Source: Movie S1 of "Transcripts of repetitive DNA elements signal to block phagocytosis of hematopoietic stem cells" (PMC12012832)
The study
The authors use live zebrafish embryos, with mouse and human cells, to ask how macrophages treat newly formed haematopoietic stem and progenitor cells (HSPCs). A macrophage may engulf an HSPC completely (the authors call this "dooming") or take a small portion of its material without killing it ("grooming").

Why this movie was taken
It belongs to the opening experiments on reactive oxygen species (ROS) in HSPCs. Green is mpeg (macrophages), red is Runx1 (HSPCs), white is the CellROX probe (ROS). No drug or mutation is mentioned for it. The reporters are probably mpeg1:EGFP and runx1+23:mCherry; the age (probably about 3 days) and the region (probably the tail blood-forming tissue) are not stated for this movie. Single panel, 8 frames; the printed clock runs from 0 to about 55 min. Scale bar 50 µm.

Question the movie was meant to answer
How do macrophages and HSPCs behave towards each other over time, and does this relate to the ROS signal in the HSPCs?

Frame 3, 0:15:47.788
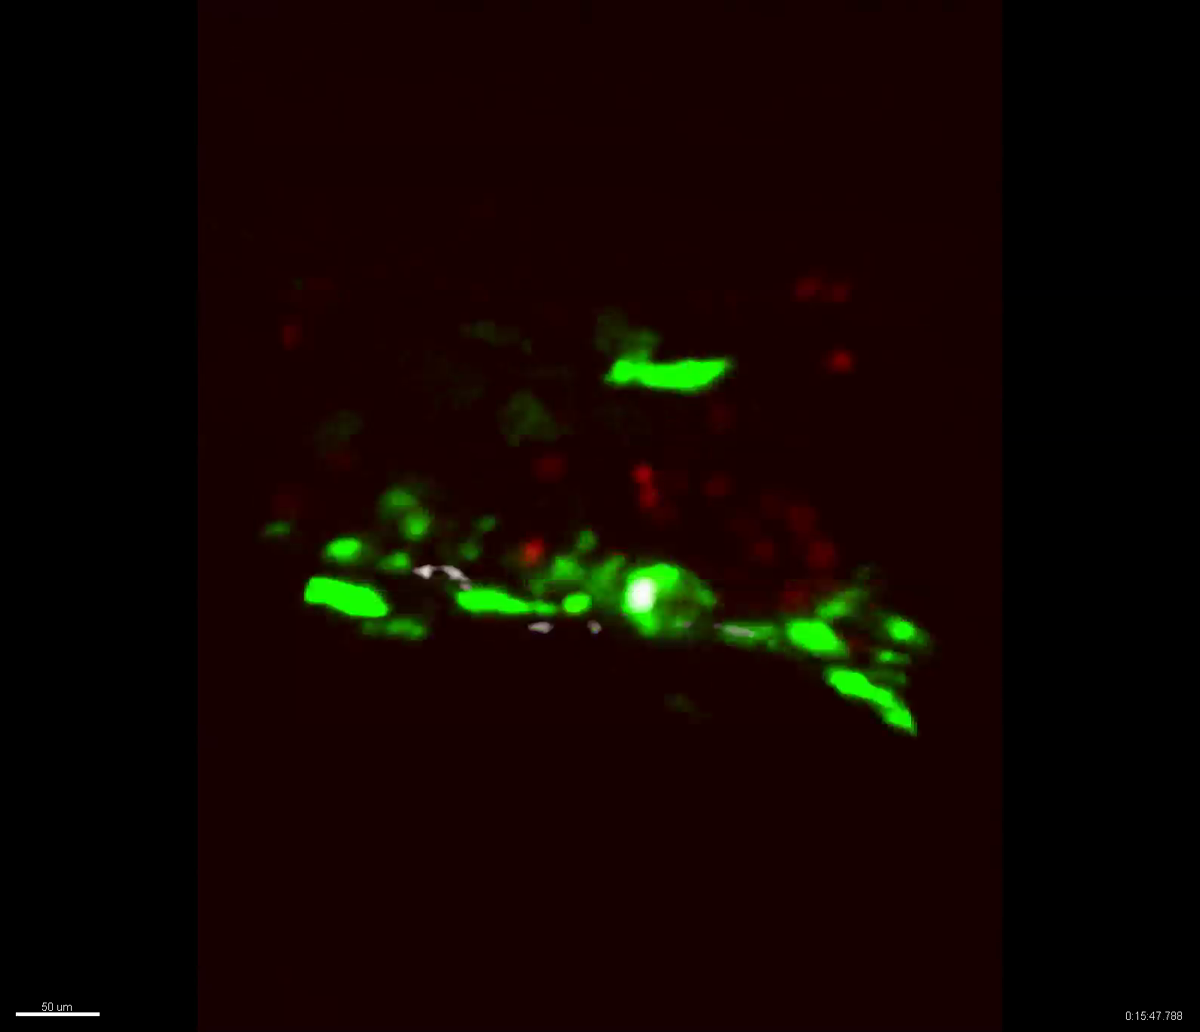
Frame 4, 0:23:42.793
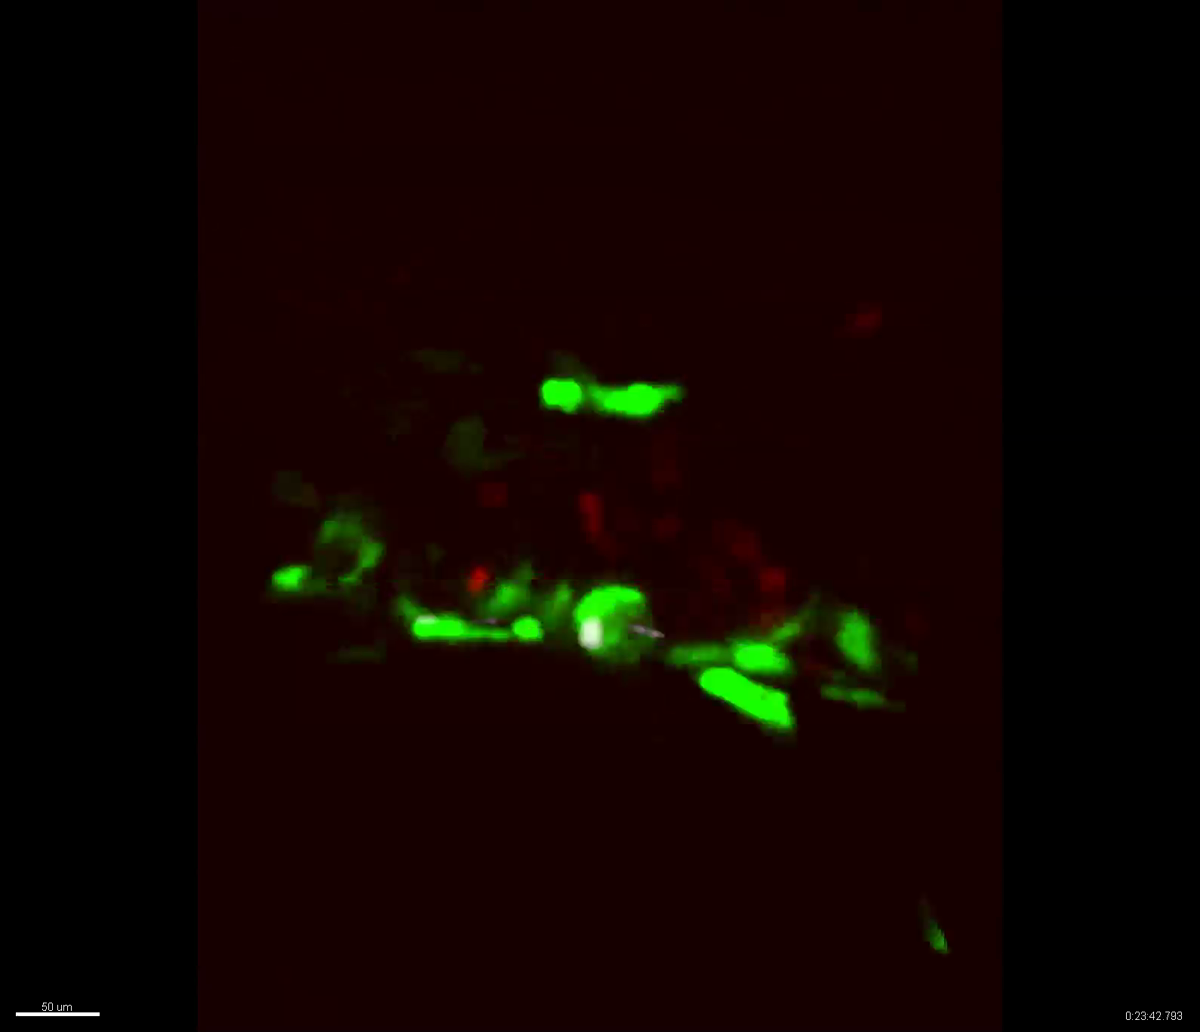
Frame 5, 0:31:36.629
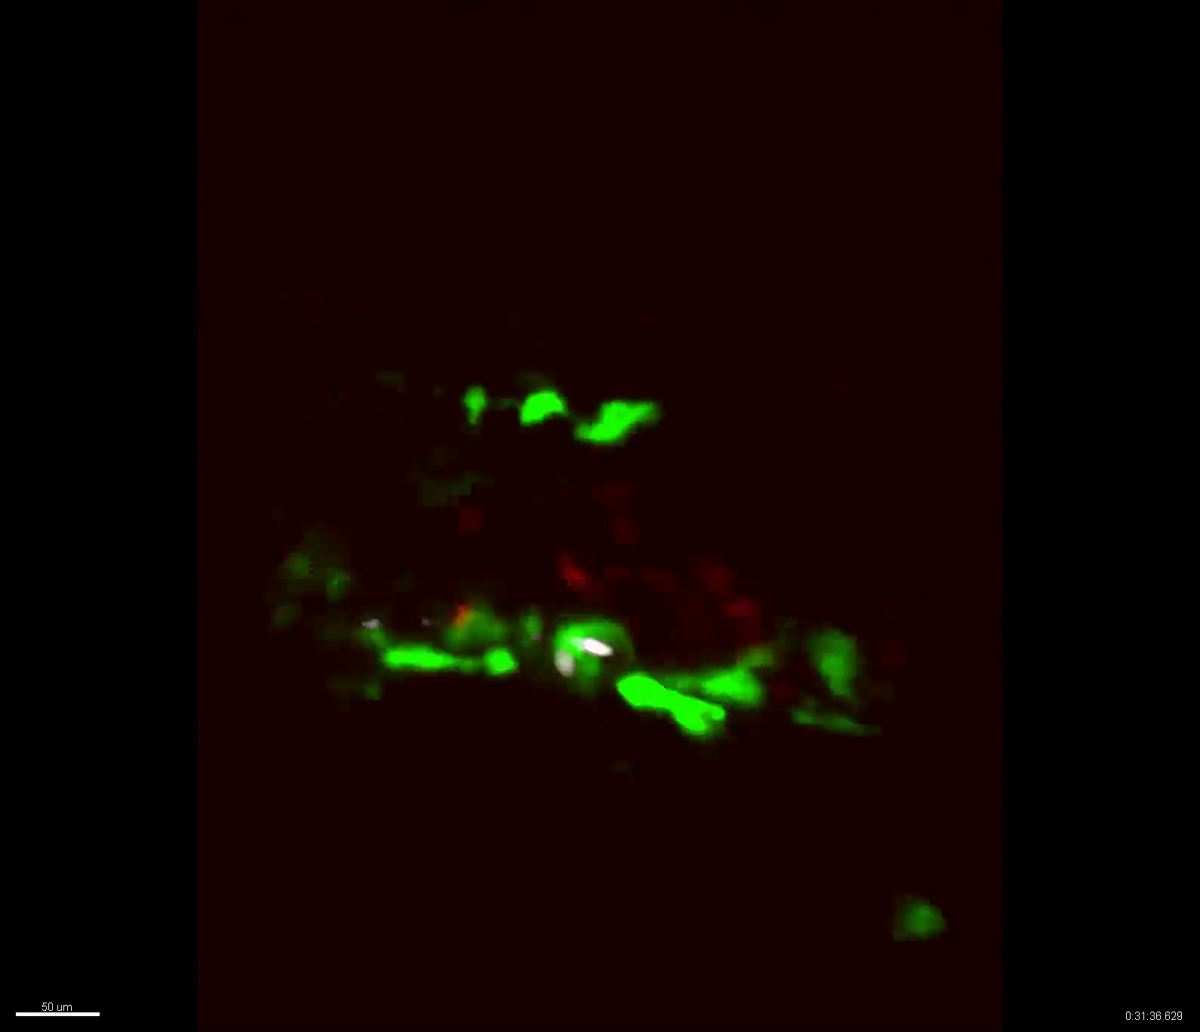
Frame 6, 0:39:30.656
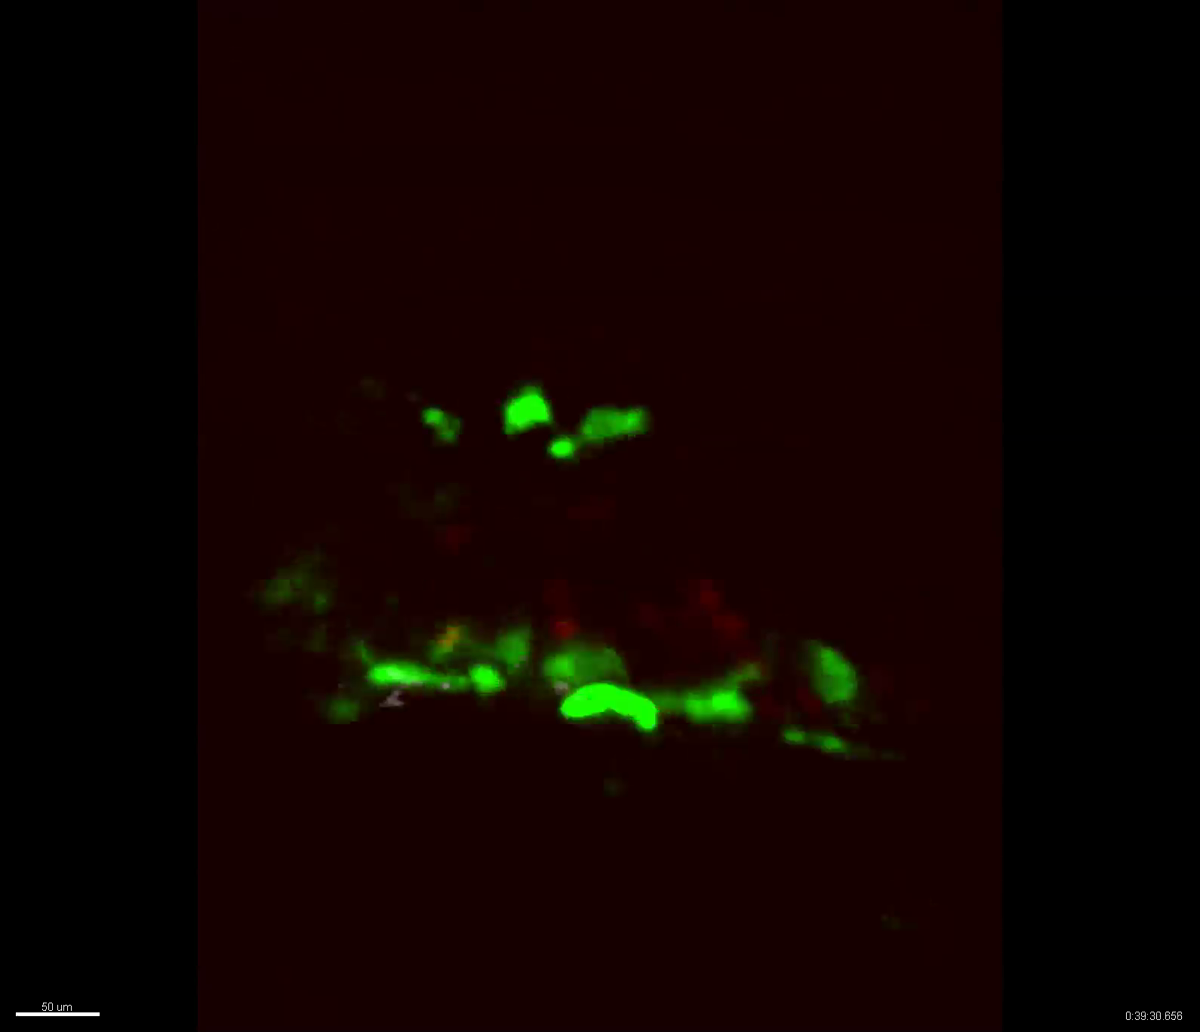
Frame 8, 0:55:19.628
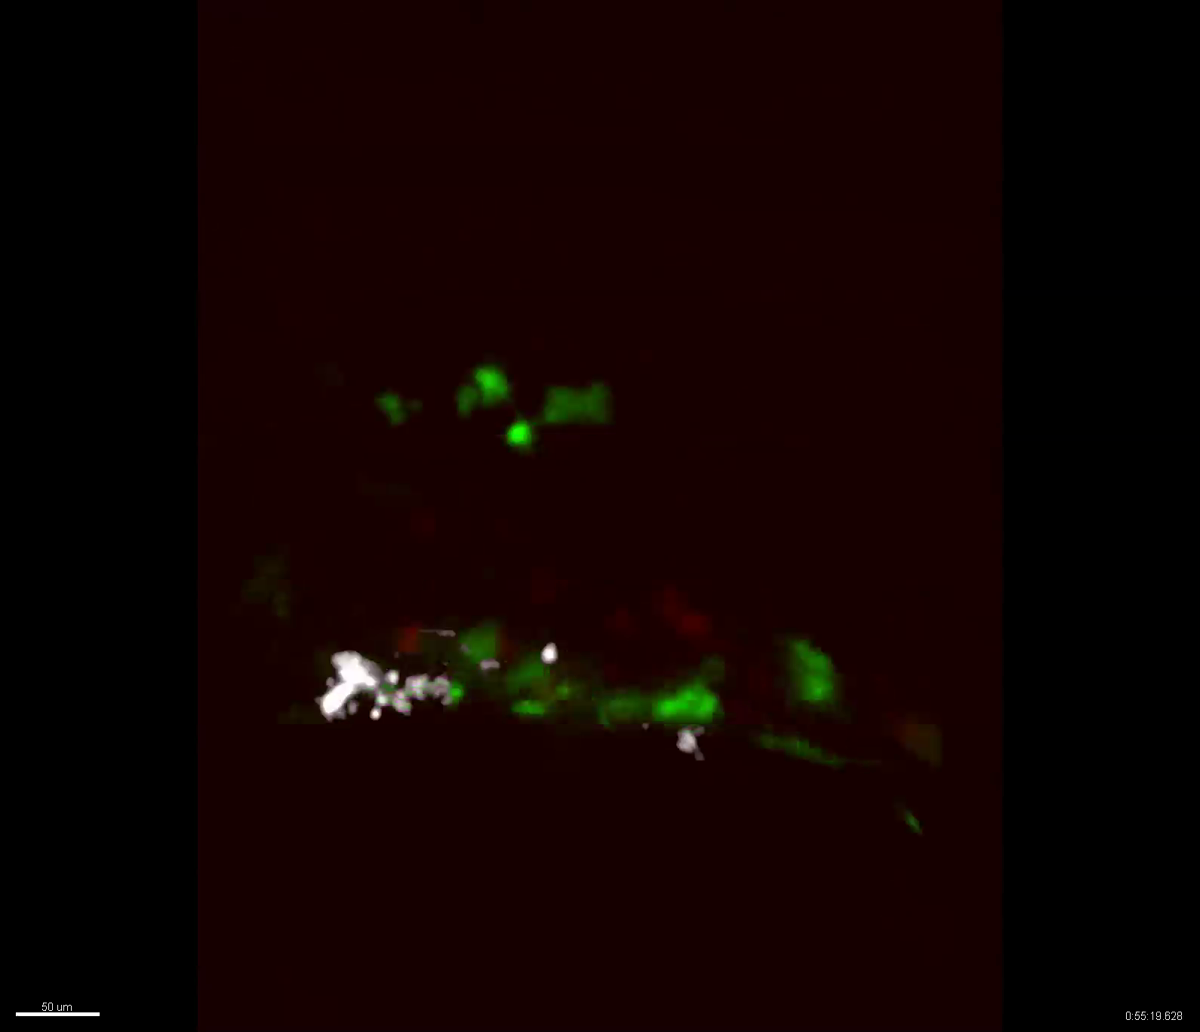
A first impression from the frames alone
CellROX spreads in a granular, one-ended wave along a single macrophage as its mpeg signal is lost. Seen: weak CellROX lies at one end of the strip-like macrophage in frame 6. By frame 8 a very bright, lumpy mass with satellite granules covers most of its track, with little mpeg left there. My notes place an intermediate clump at the same end in frame 7. Established: CellROX brightens on oxidation, and macrophages can produce oxidants through NADPH oxidase. Inference: the granular texture suits many oxidised vesicles or phagosomes, or a fragmenting macrophage, better than a uniform cytosolic burst. If real, the strongest oxidative event of the movie belongs to a macrophage beside an HSPC that had just been contacted, not to the HSPC. Probe aggregates or overlying debris remain possible.

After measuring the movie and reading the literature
Late bright clump where one macrophage fades
In one fish, one lumpy mass of oxidation-dye signal appears over the last 16 minutes at one end of a long macrophage and covers its track while the cell's green label fades, but the movie cannot show whether the dye is inside that cell, in an unmarked cell, or in debris over it.

What cannot be tested comes first: this is one event, in one macrophage of one fish, over three frames of a projection. There are no z planes, death dye, probe-only control or second CellROX movie. A placement test, run after the first draft, did not support the claim: 44% of the late white lies on the registered green, but 8% of random positions along the same band do as well.

The event itself is visible. Faint CellROX patches at the left end of the strip-like macrophage (frame 6) become a clump of 1660 px (frame 7) and a saturated lumpy mass of 4962 px (frame 8), whose tail ends at the cell's remaining green bulb. It is the brightest CellROX of the movie.

The green loss is also real, and not only masking. After correction for an assumed blending model, strip pixels under moderate white keep 5-14% of their green between frames 7 and 8; strip pixels without white keep 25-41%; four control macrophages or regions keep 61-83%. That favours an event in the strip. But a fifth, very bright macrophage keeps only 24% with no CellROX on it, so such loss does not require the dye: movement, defocus or death could each cause it. Field-wide green falls more than fourfold over the movie, and the field moves about 30 px at that step.

Other evidence also speaks against a wave within one cell. One first patch lies beside the strip; two other white blobs sit off green in frame 8; CellROX objects without mpeg are present from the start; the tail fits a shifted template better than the registered one. By the printed scale the mass is some 93 um long and about 100 um from the followed cell, although the movie and Fig. 1A disagree on scale.

I commit, narrowly, to material from another source lying in the same band (about 45%) over death of the strip macrophage (about 38%) and a burst in a living macrophage (about 12%). Cause and mechanism are untested in every case, and no statement about macrophages in general follows.

The paper uses what appears to be frame 1 in Fig. 1A and discusses only the high-ROS HSPC. The nearest paper opened ties ROS to phagocytosing embryonic macrophages in mouse limbs. Only a single-cell time course would be new, and only if the dye is proved to be inside the macrophage.

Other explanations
1. The strip macrophage dies and fragments, with oxidised remains taking up or revealing probe: about 38%. For: growth from one end; deepest green loss under white; strip loss larger than 4 of 5 control macrophages or regions. Against: 1 of 5 controls lost as much without any CellROX; white overhangs the footprint; placement null not passed; no death marker. Imaging damage could be the cause, untested.
2. Oxidative burst in vesicles of a living macrophage: about 12%. For: phagocytosing macrophages are linked to NADPH-oxidase ROS (PMC11445842). Against: it does not explain GFP loss; white lies outside the footprint; no engulfed target seen in the strip.
3. Display or codec artefact: about 5%. Background red stays 22-23 in all frames and no frames are duplicated; the mass is already present in frame 7.

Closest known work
Nearest opened: PMC11445842. In mouse limb interdigits ROS (DHE) correlates with macrophage phagocytosis and depends on NADPH oxidase. Same: ROS attributed to embryonic phagocytosing macrophages. Differs: tissue-level intensity, no CellROX, no time course of one cell, no marker loss. Left as new: only a one-cell time course of granular CellROX with mpeg loss in the uninfected CHT, if the dye is in the macrophage, which is untested.
PMC9524573 (opened): grooming and dooming in the CHT, ROS measured in HSPCs; no macrophage ROS in the passages read.
PMC6706154 (opened): pipeline for ROS probe and macrophage tracking in wounded zebrafish.
PMC7612974 (opened, a check: no match for the probe names; abstract) and PMC6736209 (abstract only): mitochondrial ROS drives necrosis of mycobacterium-infected zebrafish macrophages. Same: macrophage oxidation linked to death. Differs: infection and excess TNF.
PMC8302694 (abstract only): ROS in the CHT harms HSPCs; not macrophage-specific.

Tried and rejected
White simply hiding green: corrected for blending, green still falls (0.05-0.14 under moderate white) and also falls in uncovered strip pixels (0.25-0.41), so masking is not the whole cause; untestable where saturated. Pure uniform bleaching: rejected, since retention varies from 0.24 to 0.83 among controls. CellROX-specific loss of mpeg: not supported, because the bright macrophage falls to 0.24 without white. Shape match to the strip: not supported (null 8%; tail best at a 60 px offset). Splice, duplicate or rescaling: no sign. The first drift script failed and was rewritten. Runx1 under white was not judged, since background red is itself reduced under white.

